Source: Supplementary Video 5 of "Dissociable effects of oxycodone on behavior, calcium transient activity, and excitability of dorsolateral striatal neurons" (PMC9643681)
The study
The authues image calcium activity in neurons of freely moving mice with a head-mounted miniature microscope (Miniscope), before and after a systemic injection of the opioid oxycodone (3 mg/kg, IP) or saline. The main target is the dorsolateral striatum; the cerebral cortex is imaged in a separate group of mice for comparison.

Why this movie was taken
It is the baseline (Pre) recording, before oxycodone, from a cortex mouse. A virus carrying the calcium sensor GCaMP6f under the pan-neuronal Syn promoter was injected into motor cortex (M1), and a 1.8 mm GRIN lens was implanted after removing a thin layer of cortex. Single greyscale panel; brighter means higher calcium. Neuropil as well as cell bodies can fluoresce. The video is raw: no motion correction or background subtraction. Recordings were acquired at 20 Hz for about 5 min, but the real time covered by this file is not stated. No clock or scale bar. A companion movie shows activity 15 min after oxycodone.

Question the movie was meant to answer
What does calcium activity in cortical neurons look like before the drug, as a reference for the recording after it?

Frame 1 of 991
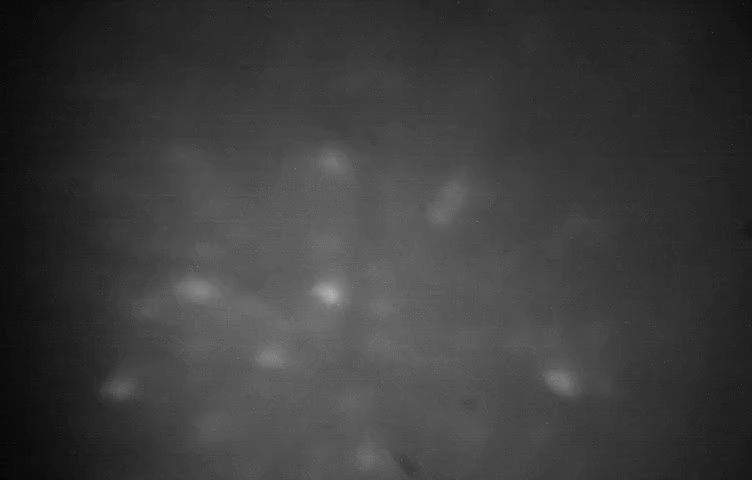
The neurons under this lens belong to motor cortex of an awake, freely moving mouse: mostly excitatory pyramidal cells, with a minority of GABAergic interneurons, which the pan-neuronal Syn promoter cannot tell apart. When such a cell fires, voltage-gated channels admit calcium, GCaMP6f brightens within tens of milliseconds, and the signal fades over several hundred milliseconds (half-decay about 350 ms with viral expression in mouse visual cortex, PMC4177405), so bursts outlast their spikes. Motor cortical cells are driven by thalamic and local recurrent input, held in check by interneurons, and known from other work to fire sparsely around movement. Oxycodone acts mainly at mu-opioid receptors, which in frontal areas weaken inhibition from parvalbumin interneurons (prelimbic cortex, PMC7985023) but also thalamic excitation of pyramidal cells (anterior cingulate, PMC6541437), so it could shift this balance either way; this movie records the cells before the drug.

At the start, about eight neurons stand out as compact, soma-like spots, the brightest near the centre and another isolated to its right, while fainter, blurred ones probably lie out of focus. The diffuse glow between them probably combines neuropil calcium with out-of-focus cells. Scattered bright cells fit sparse activity, but a single frame cannot separate a cell that is firing from one with high resting calcium or strong sensor expression; silent neurons may be invisible.

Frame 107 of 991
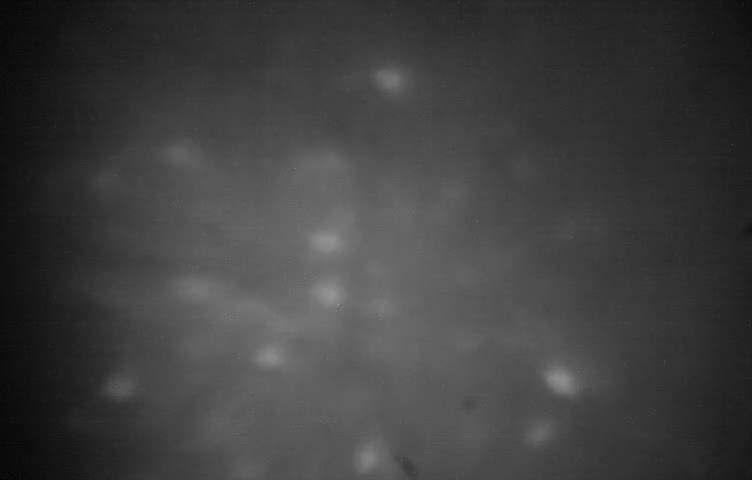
Different motor cortical neurons take turns being active, so the set of bright cells partly turns over. The brightest central cell and the elongated one above right of it (perhaps two neighbours) lose calcium steadily from the start, whereas the left-hand cell holds its signal until about frame 29 and the lower-left one even gains. Several cells then step down, and a few up, between two successive images. A gap in the recording probably makes these declines look shared, so they need not reflect a fall in common input. The central cell flares again weakly, then strongly at the end, probably with renewed bursts. Two neighbouring somata below left of it brighten in turn, the nearer one first; two cells well to its right glow only briefly. A neuron near the upper edge builds up and stays bright, probably through repeated spiking. The neuron just above the central cell rises last, as the isolated right-hand cell recovers.

Because the cells hold their positions and change at different times, these are mainly calcium transients, not movement or a focus shift; this settles the first note's doubt for several cells.

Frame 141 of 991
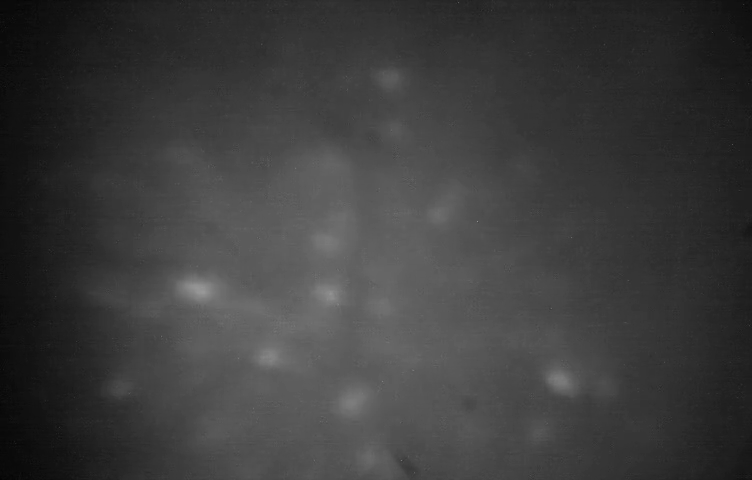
Activity passes to other motor cortical neurons, again cell by cell. The brightest central neuron fires another burst first, then dims as its calcium is cleared. The cell below left of it peaks next, just as that decay begins, and then fades too. The left-hand neuron, low since its early dimming, flickers up slightly and later rises steeply to become the brightest cell, probably through a sustained run of spikes. The elongated cell above right of centre also returns.

A soma below the centre appears late from background, and another emerges faintly beneath the upper-edge cell. These cells support the earlier suspicion that quiet neurons go unseen, so counting bright spots underestimates the population. Meanwhile, the upper-edge cell and the neuron just above the central one decline, while the isolated right-hand cell stays fairly bright.

Rises and falls overlap while positions hold, which argues against a focus shift. The staggered timing probably reflects different inputs to each cell, but one pass cannot establish a repeatable sequence.

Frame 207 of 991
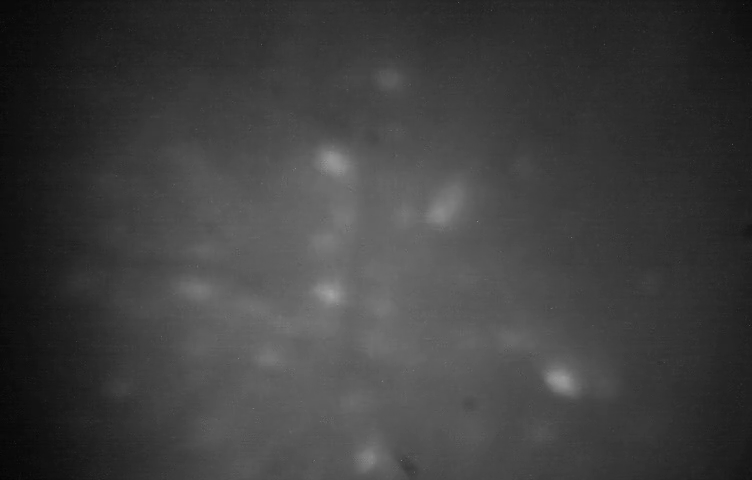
Firing in motor cortex shifts again, and a neuron that was bright at the start rejoins. The left-hand cell has ended its strong burst and dims as calcium is cleared. The central neuron fires again as this decay starts, peaks early, sags, then flares more weakly, a pattern of repeated bursts rather than one long discharge. At its first peak, near frame 158, a far-left soma and a small soma just above the left-hand cell brighten almost with it, and a faint streak beside the small soma lights up too, probably one of its dendrites. The soma below the centre fires once more before fading, and the farther of the two cells below left fades throughout.

Midway, the soma well above the central neuron, faded since the first frames, brightens and keeps rising, probably as successive spikes add calcium faster than it is removed. The elongated cell fades almost completely, then returns near the end. Both its ends light up together again, fitting one cell or two neighbours sharing input. The isolated right-hand cell and one at the lower edge also strengthen.

These late rises could reflect partly shared drive, perhaps around a movement, but the left-hand cell stays low, so recruitment is selective. They are too few to show true synchrony.

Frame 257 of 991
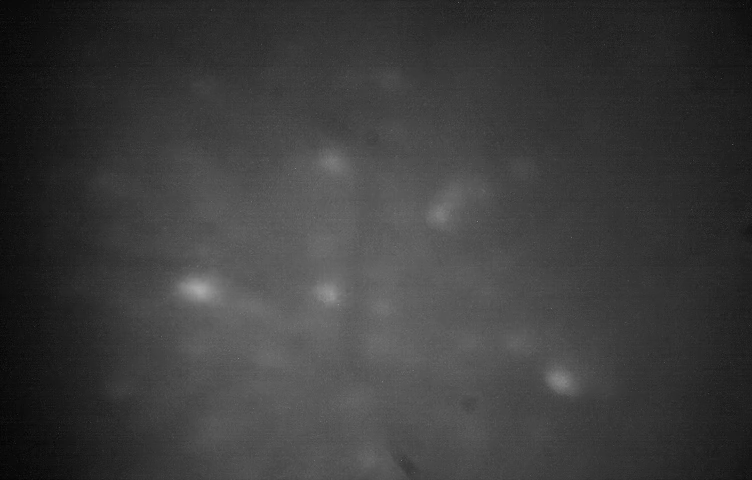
Motor cortical activity returns to the left-hand neuron while the group that rose together last time winds down. That cell brightens steeply, probably through a fast burst, partly decays, then fires again before its calcium has cleared. The central neuron flares weakly just before the first burst, dims as it peaks, then flares alongside the second. They therefore coincide only sometimes, which argues against a fixed pairing and fits inputs that overlap in part.

The soma well above the central neuron peaks early and then fades gradually, as calcium removal outpaces any further spiking. The lower-edge cell fades too, and the isolated right-hand cell declines more slowly, perhaps because it still fires or clears calcium slowly. The far-left soma, which has fired briefly before, lights up again as the left-hand cell first bursts.

The elongated cell also dims, but its lower end peaks slightly later than the upper one and stays a distinct spot while the upper end becomes faint and diffuse. This unequal time course favours two neighbours, though one cell and an overlapping process remain possible.

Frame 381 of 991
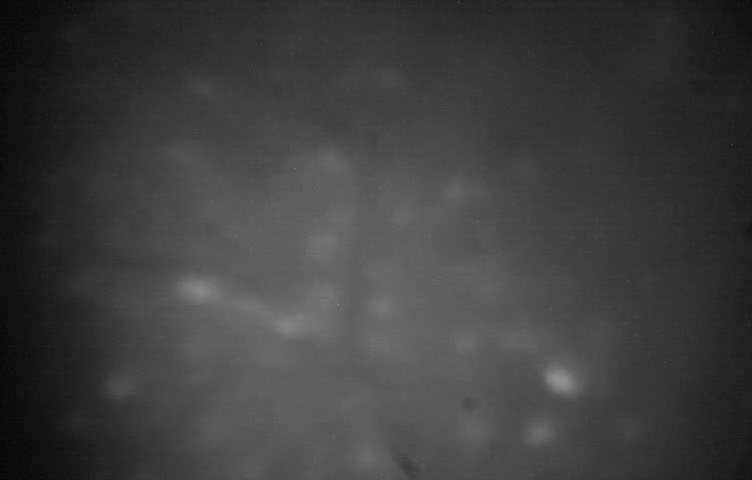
Motor cortical activity spreads from a few strongly active neurons to many weakly active ones, as different cells are recruited in turn. The left-hand neuron reaches one more high peak, then dims in steps with small flares; the central neuron flares once more and fades almost into the background. During that last flare, a soma below the centre brightens and then decays, a discrete burst. Next, the neuron just above the central one fires twice, the first time as strongly as at its earlier peak, and the two cells left of the isolated right-hand neuron rise and fade at slightly different times. The isolated cell first declines, then brightens strongly just after the soma below it has lit up again, perhaps through shared input.

The nearer neuron below left of the centre also returns, at one end of a faint band that reaches toward the left-hand cell. The band was already visible while this soma was dim, so blurred neuropil is at least as likely as a dendrite filling with calcium, and a connection cannot be inferred. The elongated structure fades, then its upper part returns weakly without the lower end, strengthening the case for two neighbours.

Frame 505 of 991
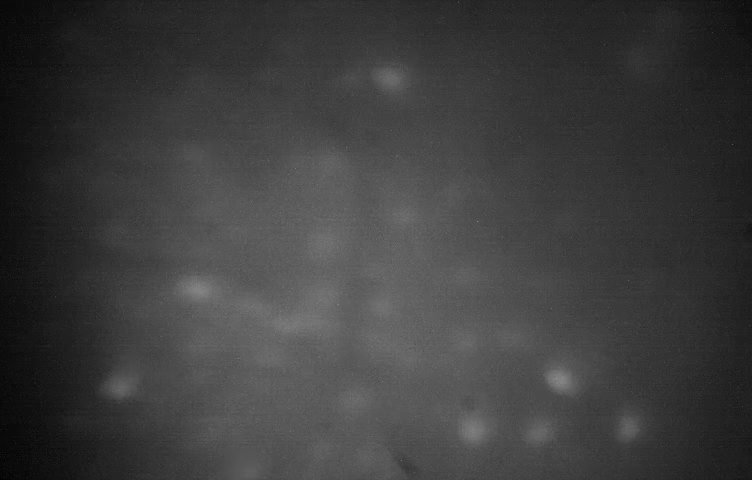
Motor cortical firing shifts toward neurons near the lower and upper edges, which hold raised calcium for longer, while the central cells manage only brief bursts. The left-hand neuron spikes sharply, falls, then refires several times and dims. As it refires, the central neuron flares once and is gone, so the two again overlap only in part. Near frame 452 the soma below the centre and the small one just above the left-hand cell peak together with another left-hand burst, the small soma briefly.

Two cells flanking the soma below the isolated right-hand neuron brighten early, dip, then rise further together and stay up, while that middle soma dips as they peak and recovers later. Proximity therefore does not decide which cells fire together; the outer pair may share input, though one joint rise could be chance. The upper-edge neuron also builds up as its faint left neighbour fades, and the lower-left cell strengthens at the end. Prolonged signals probably reflect repeated spiking, slow calcium clearance, or both.

The isolated right-hand cell first rises to its highest level, near frame 435, then declines smoothly. The faint band toward the left-hand cell persists even as the somata at both its ends dim, making neuropil or a process of another cell more plausible than a dendrite of either.

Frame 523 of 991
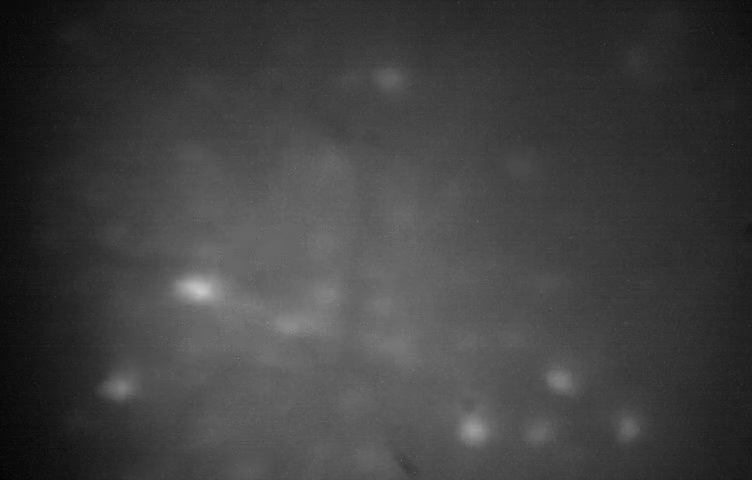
The left-hand motor cortical neuron fires another strong burst. Its calcium is nearly flat at first, then climbs steeply and is still high at the end, so spikes are probably adding calcium faster than pumps clear it. The nearer neuron below left of the centre brightens more modestly over the same period, sharpening into a compact soma, and the lower-left cell reaches its highest level. These cells may share some input, but a single joint rise could be chance.

The faint band between the first two does not change along its middle while both somata brighten. This further weakens the idea that it is an active dendrite of one of them, although a process out of focus could be missed.

Of the two cells flanking the soma below the isolated right-hand neuron, the left one strengthens while the right one does not, so their earlier joint rise was not a fixed coupling. The isolated cell and the upper-edge neuron dim, and a faint soma appears late in the upper right, showing that recruitment remains selective.

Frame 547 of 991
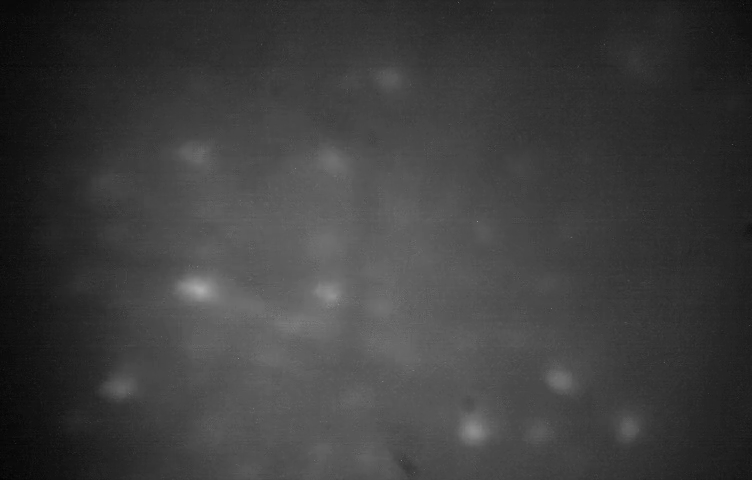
A group of motor cortical neurons is recruited almost together, in the clearest joint event so far. The central neuron, the soma well above it and another at the upper left all brighten quickly from near background, then lose calcium more slowly. This asymmetry fits a brief volley of spikes followed by clearance. A small soma just above the left-hand cell peaks first and soon fades; the central neuron peaks about six frames later, and a faint far-left soma joins.

The diffuse glow around them also swells and subsides, so they probably share a burst of input that also activates neuropil or out-of-focus cells. The bright cells near the lower edge barely change while the group rises, which argues against a focus or illumination shift and shows that recruitment is selective. Shared drive around a movement is possible, but behaviour is not shown.

The left-hand neuron was already high; it dips as the group rises, then fires again just after the group peaks before declining. The cell below left of the centre fades overall, so their earlier joint rise does not continue as joint firing with this group.

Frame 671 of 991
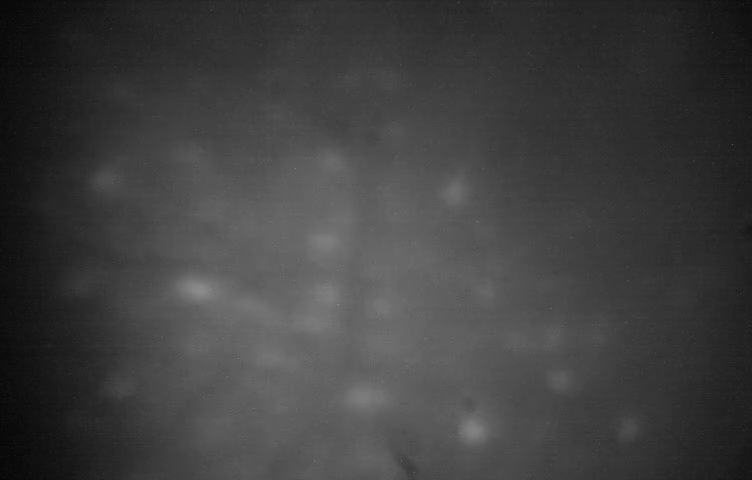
Motor cortical firing passes from the recently recruited group to scattered, mostly weaker neurons. The upper-left soma rises again first, and as it fades the central neuron and the soma well above it peak together. The small soma above the left-hand cell brightens both times. This second joint rise strengthens the case for partly shared drive, while the upper-left cell's earlier peak shows the group is not a fixed unit.

The farther soma below left of the central neuron fires abruptly, partly clears its calcium and fires again more weakly. The left-hand neuron dips and rebounds twice, probably in separate bursts. The faint band beside it persists through a dip, again favouring neuropil or another cell's process.

Later, the neuron just above the central one brightens as the latter declines. Far-left, above-right and lower-central somata follow, while the lower-left, upper-edge and isolated right-hand cells fade. The isolated cell's long, smooth decline is much slower than the central neuron's, which halves in under 30 frames; firing that tapers off or slow calcium clearance could explain it. Of the lower-right flanking pair, only the left cell recovers at the end as the right one dims, so they remain only loosely coupled.

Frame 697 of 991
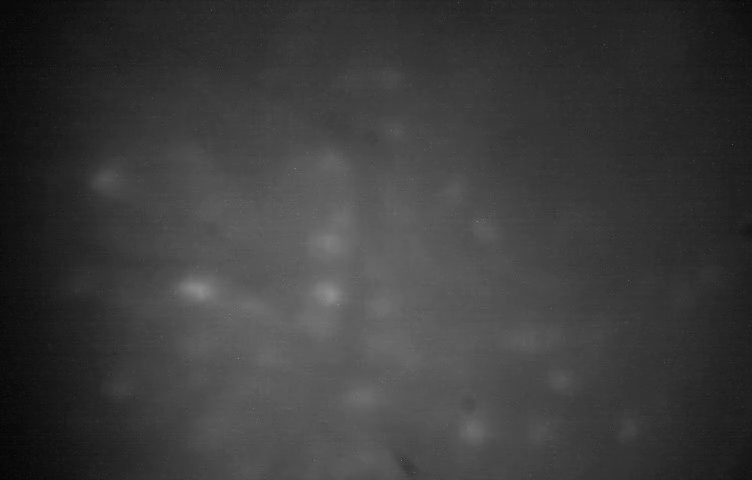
Motor cortical firing moves through a few neighbouring neurons, each with its own timing. The left-hand neuron bursts first, its calcium climbing quickly and then falling more slowly as it is cleared. Near its peak, a soma seen only in brief flashes before brightens directly above the neuron that sits just above the central one. That neuron brightens too and outlasts the upper soma, whose glow soon fades. The far-left soma also rises to a strong peak. The central neuron stays dim through all this, then fires abruptly late, as the others decline. These close neighbours therefore receive at least partly different drive, although a chance sequence cannot be excluded.

The upper part of the elongated structure dims while its lower end stays dark. A separate soma to the right of that lower end brightens instead, so a new cell has joined. At the lower right, the middle soma returns faintly while the left flanking cell weakens. The faint band does not brighten along its middle with the left-hand burst, again arguing against it being that cell's active dendrite.

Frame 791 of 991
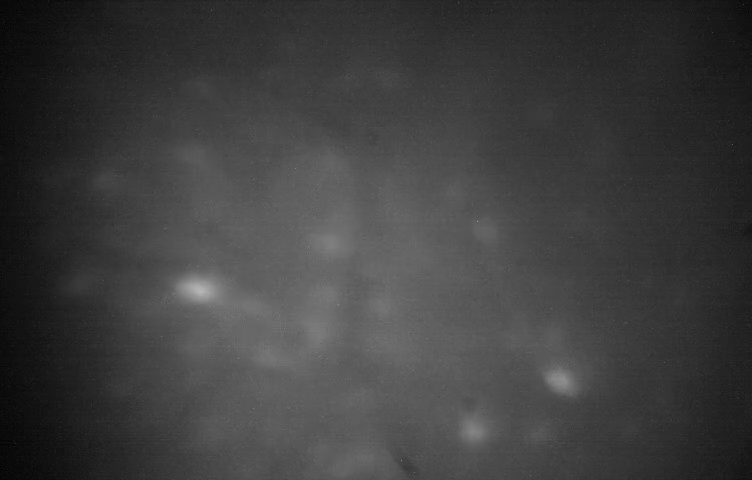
Motor cortical activity moves from the central neurons to the isolated right-hand cell, and then the left-hand neuron bursts. The neuron just above the central one peaks first. The central neuron refires and peaks next, then loses calcium slowly, so the two again follow different time courses. Meanwhile the isolated cell climbs from its lowest level to about three-quarters of its highest, probably because repeated spikes add calcium faster than it is cleared. The left-hand cell instead fades almost to background, then brightens abruptly near the end, fitting a fast burst.

Below the isolated cell, the middle soma rises briefly and fades as the left flanking cell returns sharply. The right flanking cell is nearly lost, again arguing against a fixed group. The elongated structure's upper part lights alone midway, making two neighbouring cells the likely explanation. Its lower end stays dark; the spot that brightens near it at the end is the separate soma to its right. The faint band persists while the left-hand cell is quiet and does not brighten along its middle with the burst, so it probably belongs elsewhere.

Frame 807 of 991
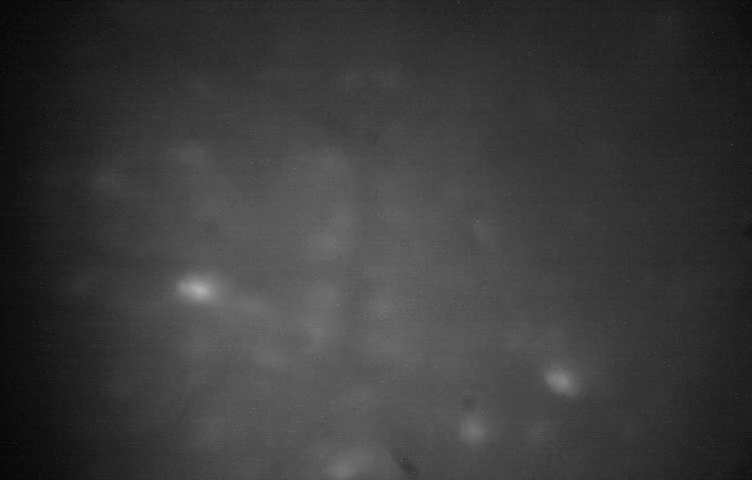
Motor cortical firing narrows to a few neurons as their neighbours fall quiet. The left-hand neuron gains a little more calcium, peaks midway and then begins to dim, so its burst has probably ended or slowed enough for clearance to overtake entry. A soma just below the central neuron peaks at almost the same moment and fades, and the upper-left soma flickers up briefly. The neuron just above the central one fades from the start, and the small soma to the right of the elongated structure dims too; the central neuron itself stays near background. The diffuse glow subsides slightly, perhaps because neuropil and out-of-focus cells are less active.

A cell at the lower edge brightens early and stays raised, and the isolated right-hand neuron loses little of its signal, so this is not uniform dimming. The part of the faint band nearest the left-hand cell becomes slightly clearer during the burst, but its middle does not, as expected of light scattered from the bright soma. A dendrite of that cell therefore remains unlikely.

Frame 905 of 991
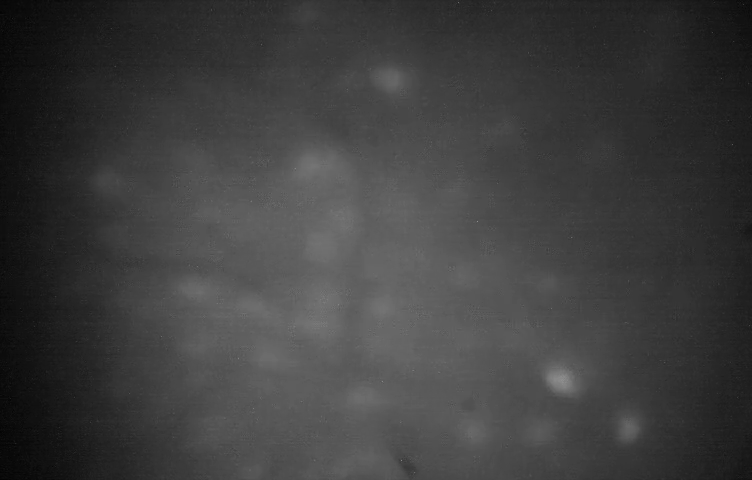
Motor cortical firing moves away from the left-hand neuron to cells near the lower right and upper edge. The left-hand neuron dips and then fires once more, so its burst had not quite ended, before dimming steadily almost to background as clearance outpaces calcium entry. The soma just below the central neuron fires again at about the same time, and soon afterwards a soma further above the central one gives a short, strong burst. The right flanking cell, nearly lost before, builds up and stays bright, probably through repeated spikes, while the left one fades. These opposite changes again argue against fixed coupling. The soma below the centre fires a discrete burst, then declines.

Late on, the upper-edge neuron emerges and strengthens. At the end, a faint far-left soma, the isolated right-hand cell and a soma beside the one well above the central neuron rise too, perhaps through partly shared drive, although the left-hand cell stays low.

The middle of the faint band persists while the left-hand soma loses most of its signal. This again weakens the dendrite reading and makes scattered light an unlikely main source there; neuropil or another cell's process fits better.

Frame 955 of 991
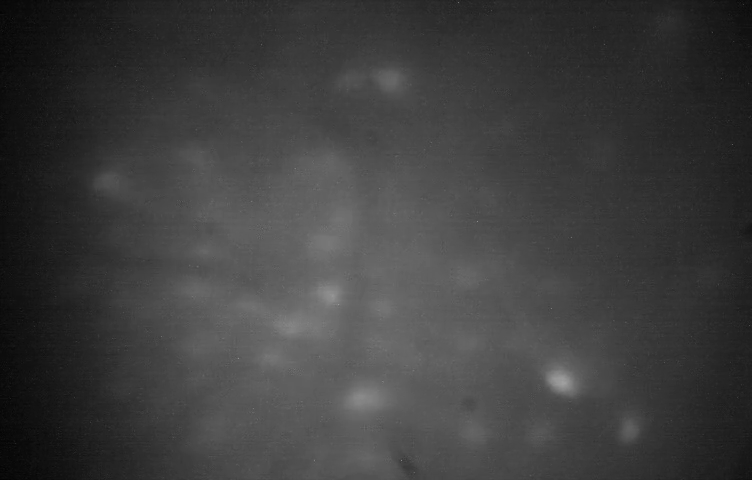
Motor cortical activity returns to the central neurons as a staggered sequence of short bursts. The soma below the centre, whose calcium was falling, fires again first, to its highest level. The central neuron then rises abruptly from background, peaks midway and dims more slowly, fitting a brief volley of spikes followed by clearance. The upper-left soma brightens with it and soon fades, and the farther soma below left of it joins near the peak. As the central neuron declines, the far-left soma and the small one above the left-hand cell light up, then the nearer cell below left of the centre strengthens.

The soma well above the central neuron stays dark, although it joined the central cell's earlier joint bursts, which weakens the case for fixed shared drive; its left neighbour fades after its own burst. The small soma, which led the earlier joint event, now follows, so the order is not fixed either.

The isolated right-hand cell stays bright, probably through continued spiking, while the left-hand neuron remains low. Late on, the upper-edge cell's left neighbour reappears.

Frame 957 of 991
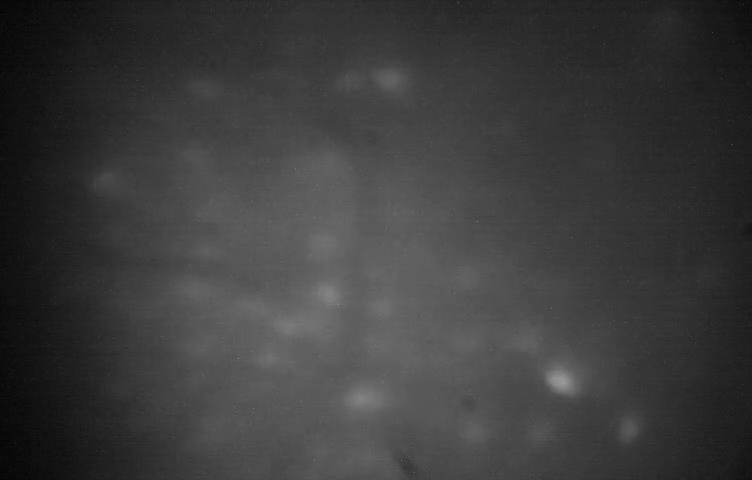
Most motor cortical neurons lose signal together in one step between these frames: the central neuron, the far-left soma, the soma below the centre and the diffuse glow all drop by more than their preceding decline predicts. A step this broad is unlikely to be calcium clearance in a single frame. A short gap in the recording is probable, so the speed of changes here cannot be read and their coincidence means little.

Against this fall, two cells gain signal: a soma above the upper-left one, which had flared weakly a little earlier, and one just above left of the isolated right-hand neuron. Both remain visible in the next frame, so they have probably fired during the unrecorded interval. They lie far apart, so shared input is possible but not shown. A soma above the neuron just over the central one, bright a moment before, fades almost completely, as a brief burst would.

The isolated right-hand cell and the upper-edge neuron lose only a little, consistent with their slow calcium decay and against a focus shift.

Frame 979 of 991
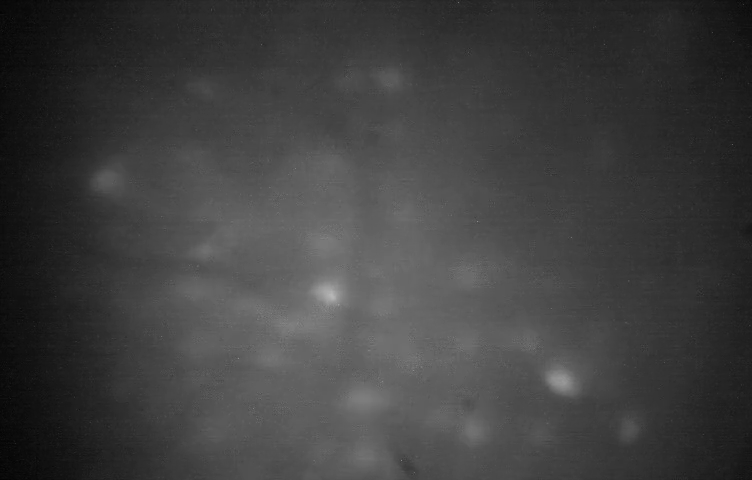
A subset of motor cortical neurons fires again as a near-joint event. The small soma above the left-hand cell steps up first and holds, the left flanking cell begins to brighten next, and the central neuron follows. Then the central neuron, the far-left soma and the small one all climb steeply together, fitting a brief volley of spikes. A faint streak beside the small soma brightens with it, as it did in an earlier burst, and is probably one of its dendrites. The small soma is already fading while the central and far-left cells stay high, so its burst was probably shorter.

These three also fired nearly together around frame 158 and in the event after frame 523, and followed one another in the sequence after frame 905. Their repeated recruitment strengthens the case for partly shared drive, though their order varies. The upper-left soma, which joined before, stays dark, so the wider group is not fixed.

The upper-edge neuron and the soma below the centre lose calcium meanwhile, and a lower-edge cell emerges. The isolated right-hand cell stays bright and the left-hand neuron stays low, again arguing against a focus shift.

